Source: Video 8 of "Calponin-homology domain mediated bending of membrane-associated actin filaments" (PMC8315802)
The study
The authors use a cell-free system of purified proteins on a flat supported lipid bilayer on glass. They attach 'curly', a His6-tagged fragment (residues 1-189, with the actin-binding calponin-homology domain) of the fission yeast IQGAP protein Rng2, to nickel-chelating lipids, and test how actin filaments behave when bound to it.

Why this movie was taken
It belongs to the experiments in which rabbit skeletal muscle myosin II filaments and ATP were added to actin filaments already bound to the curly-coated bilayer. Rabbit muscle actin is labelled with Alexa488 (shown in grey/white) and imaged by TIRF microscopy, which shows only the layer close to the glass. Myosin, curly and the lipids are not visible. Three panels side by side show three example regions, each with its own printed clock, running from 0 to 380 s. The paper does not say how long after myosin addition 0 s is. Scale bar 1 µm.

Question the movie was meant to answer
Do the shape, size or position of the membrane-bound actin structures change over time after myosin II filaments are added, and if so how and how fast?

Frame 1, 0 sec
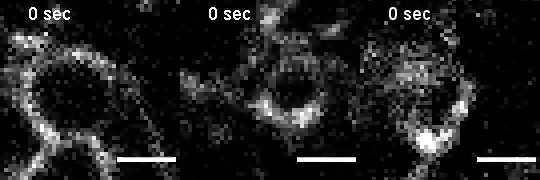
Actin filaments here lie on a fluid membrane, held by curly, the actin-binding fragment of Rng2, whose His tag anchors it to nickel lipids. These tethers can probably drift with the lipids, so bound filaments can bend and slide while staying near the glass, where TIRF detects their Alexa488 label. Curly alone is enough to make curves: in the same study's myosin-free recordings, single filaments close into rings about 0.9 µm from wall to wall within about 4 s. Muscle myosin II forms bipolar filaments whose heads use ATP to walk toward actin barbed ends, so one myosin filament can slide neighbouring actin filaments past each other. The Rng2 actin-binding domain slows this motor strongly in gliding assays (PMC9610768), so movement here may be slow. The experiment asks whether myosin force reshapes actin already curved by curly.

At clock zero, the first structure is a ring about 1.5 µm across whose wall meets a second arc at a junction, so it belongs to a connected network. The second is an uneven loop about 1 µm from wall to wall, with most actin at its base. The third is not yet a ring: a loose mesh faces a long curved arc across an actin-poor gap, with a dense clump at the base. Outside actin may offer material to recruit or anchors that resist pulling. Myosin is unseen and was added at an unknown earlier time, so one frame cannot separate curly's bending from motor action.

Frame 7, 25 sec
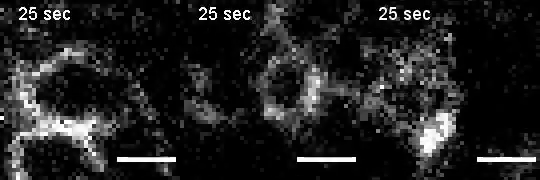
Actin is being redistributed within the structures, and local compaction has begun. At the junction of the larger ring with its neighbour, actin gathers into a dense focus by 10–15 s, then spreads by 25 s into a thick, straighter shared wall. This flattens the ring's lower side while its opposite wall stays roughly in place. In the second structure, a thin wall already runs most of the way round by 20–25 s, and the densest actin travels from the base up one flank at about 20 nm/s, while the opening keeps a similar size. In the third, the long flanking arc shortens into a compact clump at the base, mostly after 15 s.

Unseen myosin filaments could drive this by sliding actin along actin, while curly's fluid tethers let bundles move and remain near the membrane. The pace would suit a slowed motor: muscle myosin moved actin at roughly 6–35 nm/s when the Rng2 domain was present (PMC9610768). Curly bends filaments without any motor, so some curving may be its own work. Filaments settling closer to the glass could add to the brightening, but do not readily explain the coordinated arc shortening.

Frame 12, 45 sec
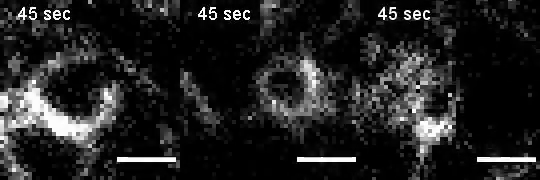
The largest structure is turning from a junction in a network into a ring of its own. Its flattened shared wall bows outward after 35 s and thickens into one continuous bundle. By 45 s this bundle wraps the base and climbs the formerly open flank, while the far wall stays thin, so closure is nearly complete but uneven. The neighbouring arc is still present, so the bundle is not simply absorbing it. Actin signal in this region has risen by about 40% since 0 s, so filaments are probably arriving from the surrounding network, or settling nearer the glass, as well as being gathered locally. Myosin sliding could pull them in and curly may favour the curved path, though neither is visible.

The second loop becomes smaller, rounder and more even: its outer width falls from about 1.3 to 1.15 µm as its side strands fade and the dense patch at its base disperses. Its total actin does not fall, so the same filaments occupy a tighter loop. Losing outside connections could free it from opposing pulls. In the third, the clump shortens further, and a small actin-poor gap appears beside it by 45 s, perhaps a forming loop, while the surrounding mesh remains loose. Contraction is therefore local and not synchronised between structures.

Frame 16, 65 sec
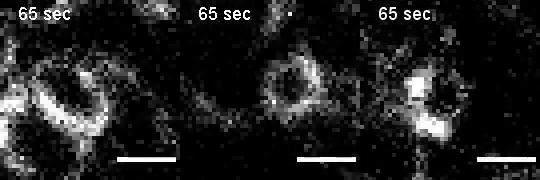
The third structure now goes through its fastest change: its loose mesh collapses into a loop. From 50 s filaments gather into a wall beside the gap, which thickens by 60 s and joins the base clump, then condenses into two dense foci by 65 s. A faint arc completes the far side, supporting the earlier guess of a forming loop. The mesh thins as the wall brightens, so existing filaments are probably swept together, most likely by myosin sliding; some detachment is possible.

The largest ring winds inward like a spiral. The end of its flank curls inside the thin far wall from 50 s, cutting the open centre from about 1.1 to 0.6 µm² by 65 s. Curling is what curly alone does to free filament ends in myosin-free recordings, so bending and motor sliding may act together here. The neighbouring arc remains, but its bridge to the ring, strong at 60 s, is only a faint link by 65 s, as expected if tension is stretching a weak point.

The second ring is still tightening slowly, to about 0.77 µm from wall to wall, and its actin spreads somewhat more evenly from flank to base.

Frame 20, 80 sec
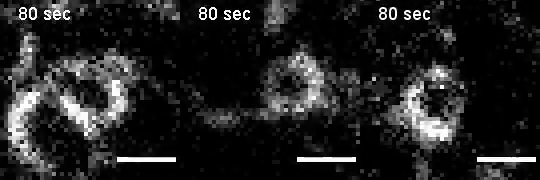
The third structure matures from a lopsided loop into a closed ring about 0.8 µm from wall to wall. Its two dense foci merge along one flank by 70–75 s while the faint far arc fills in, and by 80 s actin surrounds the centre, though the base stays densest. Filaments probably slide around the loop from the foci, since the wall evens out as they disperse.

The largest ring tightens into a narrow, elongated loop: its curled flank end extends along the inside by 70 s and narrows the centre to a slit at 70–75 s, roughly 0.25 µm² of open membrane. By 80 s the slit has begun to widen. A faint link still joins the ring to the neighbouring arc. Between 75 and 80 s everything in this region, including a distant strand with no link to the ring, moves sideways together by about 0.3 µm while the other two regions stay still, so this is an imaging shift rather than the network pulling.

The second ring barely changes size, but a loose curved strand straightens and joins its base, as expected if myosin is tensing it; this may bring in new filaments.

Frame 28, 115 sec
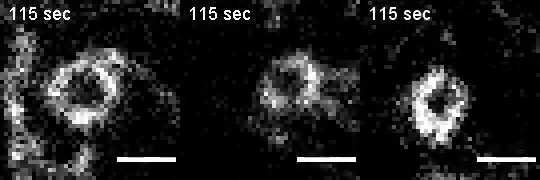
The largest structure frees itself from the network and rounds up. Between 80 and 95 s the neighbouring arc uncurls and straightens away from it as their link thins, and over the same seconds the slit opens into a rounder centre, so the earlier narrowing was not steady constriction. A strand still runs off the ring's base at 100 s but has parted by 110 s, leaving a separate curved piece below; by then actin surrounds the centre on all sides. Because the opening starts before this strand parts, release from the arc is the likelier trigger. Uneven outside pulling probably held the loop elongated, and sliding and filament bending could then even out the wall.

The third ring compacts: the actin fringe beside one flank disappears by about 100 s while the wall thickens, the centre shrinks and the outer width falls from about 1.2 to 1.05 µm. Its total actin does not fall, so myosin probably draws the nearby filaments inward rather than stripping them off.

The second ring keeps nearly the same size. The strand at its base persists to 100 s, then gives way to diffuse actin and a small clump below, so release is as likely as the recruitment I suggested.

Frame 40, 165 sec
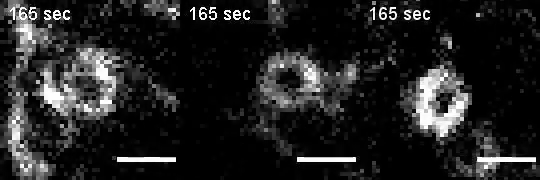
The largest ring is not permanently free of the network. By 130 s, actin builds up on the flank facing the long neighbouring bundle. By 140–145 s, the curved piece below has reached the ring's base again, making a second loop with that bundle, so the release I described was temporary. This strand fades by 165 s, while the flank actin condenses into a dense crescent beside a smaller ring, about 0.9 µm across compared with roughly 1.2 µm at 115 s. Myosin sliding may have tightened some filaments into the inner ring while outside links held others in the crescent, so part of the narrowing is a division of the wall rather than pure constriction.

The second ring becomes more complete without shrinking: its weak flank, opposite the densest one, fills in by 155–160 s, probably as filaments slide around the loop. A side strand meets the dense flank from about 150 s. The third evens out by 140–145 s, then becomes lopsided again. Its centre narrows but its outer size falls only slightly, so compaction is now slow.

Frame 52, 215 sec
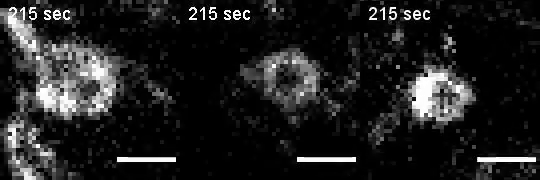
Actin is being redistributed within the rings more than the rings are shrinking. In the largest structure, the dense crescent rejoins the wall along the base by 170–180 s, restoring an outer loop of about 1.3 µm with the small ring nested inside it. The narrowing I described at 165 s was therefore a temporary division of the wall. The neighbouring long bundle parts by 180 s: its upper piece runs into the ring's flank, while its lower piece gathers into a looped strand of its own. Unbalanced myosin pulling probably broke a weak stretch.

The second ring loses most of its side clump by about 190 s. Its densest actin, parked on that flank for well over a minute, then sets off again along the wall toward the far arc, in the same direction as its first move from the base. The outside link may have been holding it.

The third ring nearly opens beside its base at 180 s, then reseals. Its densest actin moves from base to flank by 215 s, the opposite sense to the second ring, as the elongated ring rounds up to roughly 1 µm. This suggests filaments sliding around the loop, although rotation of the whole ring would look similar. The whole ring is also creeping toward the small clump beyond its far side.

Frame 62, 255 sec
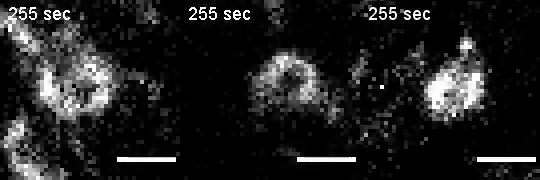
The rings keep remodelling without a shared, steady constriction. In the third, actin stays piled on one flank until about 240 s, then moves on over the far arc toward the opposite flank between 245 and 255 s, continuing the earlier direction and leaving two dense flanks and a nearly filled centre. Its outer width stays near 1 µm. The ring has crept toward the nearby clump, their separation falling from about 1.25 µm at 80 s to 0.75 µm, and from 245 s a faint strand joins them, so a contractile link may be drawing them together. The sideways jump between 250 and 255 s is shared by everything in this region but by neither of the others, so it is an imaging shift and not part of this approach.

The second ring's dense segment reaches the far arc, opposite the base, by 225–240 s. This leaves the base as the thinnest part of the wall by 255 s, while actin beside one flank reaches an outside clump. Filaments sliding out of the base, or detaching there, would both fit.

In the largest structure, the far wall of the outer loop thins at 230 s, recovers by 240–245 s and thins again by 255 s, leaving the smaller ring dominant. The looped strand below also loses its inner side, perhaps as poorly tethered filaments slide away or detach.

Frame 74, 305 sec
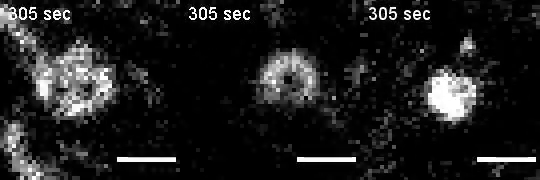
The third ring now contracts into a compact actin cluster. Its two dense flanks are still apart at 265 s and spread into each other by 280 s, when the strand to the nearby clump has gone and the ring has begun to back away from the clump by about 0.1 µm, as if a pull had been released. Actin then piles up at the base by 290 s, and by 305 s the centre is almost filled, leaving one dim off-centre patch. Outer width falls from about 1 to 0.85 µm while total actin signal falls only about 10%, so most filaments are probably being packed together by myosin, with some loss possible; display saturation blurs this balance. Losing the outside link may have removed resistance.

The second ring draws in or sheds its loose flank and outside strand, and tightens a little more, to about 0.6 µm from wall to wall. Its base remains weak, but its total actin holds steady, so this too is packing rather than loss.

In the largest structure, loose actin on the far side condenses into a rounded, mesh-filled patch about 1.3 µm across, so the smaller ring's dominance was temporary. Its attachment to the long bundle may resist further contraction.

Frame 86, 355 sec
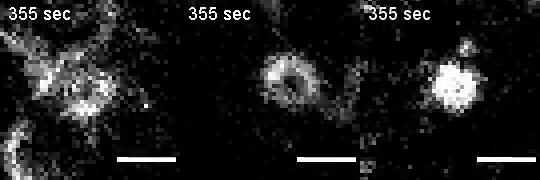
The third structure becomes an evenly filled actin cluster, but it reopens on the way. A faint outside strand meets its flank at 315 s, the dense actin stretches toward that side by 320 s, and a gap walled by a thin arc is clear at 330 s. By 335 s the strand to the nearby clump has formed again, and the cluster moves back toward the clump by about 0.15 µm by 350 s, as expected if the link pulls. The gap fills by 345–355 s with the link still in place. Outer width holds at 0.8–0.85 µm, so the filaments are mainly redistributing; perhaps packed actin now resists myosin.

The second ring holds its size. Its small centre looks wider or narrower from frame to frame without a trend, the base stays thin, the far arc and one flank stay densest, and outside actin reaches its lower side.

In the largest structure, a focus at the long bundle's attachment spreads into a straight strand by 355 s, and another strand joins from above from about 335 s. The mesh thins on that side, leaving actin densest at the base and opposite flank, as expected if outside tension pulls filaments out.

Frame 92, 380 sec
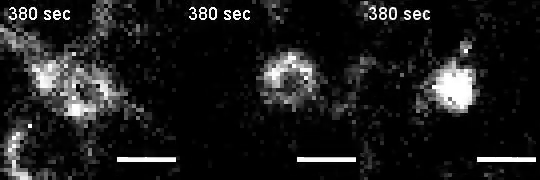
The actin keeps rearranging to the end, with no shared final size. In the largest structure, a small ring reappears out of the mesh: its centre clears by 370 s and persists to 380 s, inside a wall roughly 0.8–0.9 µm across that is densest at the base and far flank. Actin at the long bundle's attachment gathers into a separate dense focus while the strand from above fades. Myosin probably splits the mesh into ring and focus, much like the division of the wall seen at 165 s.

The second ring stays just under 1 µm in outer width, its base thinner than the opposite arc as its outside link weakens.

The third remains a compact cluster and ends slightly smaller, near 0.75–0.8 µm, with a flank drawn out at 370 s. The link to the nearby clump is still there, so such a link does not prevent packing. Total actin signal is a little lower than before, and saturation could hide both density changes and a small gap.

Over the movie, the second loop narrowed from about 1.3 to 0.95 µm and kept its open centre, the third collapsed into a cluster, and the first stayed networked, so local filament packing and outside links probably shape each outcome.

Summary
Curly tethers actin filaments to a fluid membrane and bends them into loops without any motor. Unseen myosin II filaments probably then slide the filaments past one another, using ATP. At 0 s, the actin forms a large ring about 1.5 µm across within a network, an uneven loop about 1.3 µm in outer width, and a loose mesh with a dense base. The second loop narrows to about 1.1 µm by 75 s, then slowly to 0.95 µm, keeping its open centre and its total actin. The mesh collapses fastest at 50–65 s and closes into a ring by 80 s, about 1.2 µm in outer width, which loses its clear centre by 255 s, packs to about 0.85 µm by 305 s, briefly reopens near 330 s and ends as a cluster near 0.75–0.8 µm. The large ring winds in to a slit at 70–75 s, reopens, divides by 165 s, rejoins by 180 s and ends as a smaller ring, about 0.8–0.9 µm, beside a dense focus and still linked to neighbours. Contraction is therefore local, unsynchronised and partly reversible.

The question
Yes. Shape changes in all three regions within tens of seconds, and all three structures end smaller. The second loop shrinks at roughly 5 nm/s from 30 to 75 s, then below 1 nm/s. The third shrinks early (80–110 s), again at 265–305 s (about 3 nm/s) and slightly to the end. The first shrinks in reversible steps and partly by dividing. Position changes too: the third moves about 0.3 µm toward a nearby clump by 240 s, backs off when their link goes near 280 s, and returns when it re-forms by 335 s. The jumps at 75–80 and 250–255 s move one whole region each, leave the other regions still, and are imaging shifts. Myosin-free rings in the same study hold about 0.9 µm from wall to wall over 15 s; the second loop ends near 0.6 µm, so curly's bending alone probably does not explain the shrinkage. Those controls are short, and this movie shows neither myosin nor the time before its addition, so it cannot prove the cause, and three chosen examples cannot give typical rates.

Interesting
First, the second ring tightens while its total actin signal stays constant or rises slightly. Overlapping filaments sliding further round the loop would do this; filament loss would not. I am fairly confident of the measurement. Repeating it with blebbistatin or without ATP would show whether myosin is needed.

Second, dense actin travels around the loops: in the second at about 20 nm/s over 0–30 s, then again after 180 s in the same sense; in the third mostly in the opposite sense from about 190 to 260 s. This could be sliding around the loop or rotation of the whole ring. The speed fits muscle myosin slowed by the Rng2 domain, about 6–35 nm/s in gliding assays (PMC9610768). Curly is reported to bend filaments consistently anticlockwise (PMC10111394), so opposite travel would need mixed polarity or different motor placement. I am unsure. Sparse labelling of single filaments with marked ends would test it.

Third, outside links seem to steer position more clearly than they limit size. The third structure packs as its link is lost, but stays compact after the link returns. I am moderately confident. Cutting links with a laser while measuring ring width and position would test this. Myosin can also break and compact membrane-bound actin at low ATP (PMC3545444), so imaging single filaments should check for breakage.

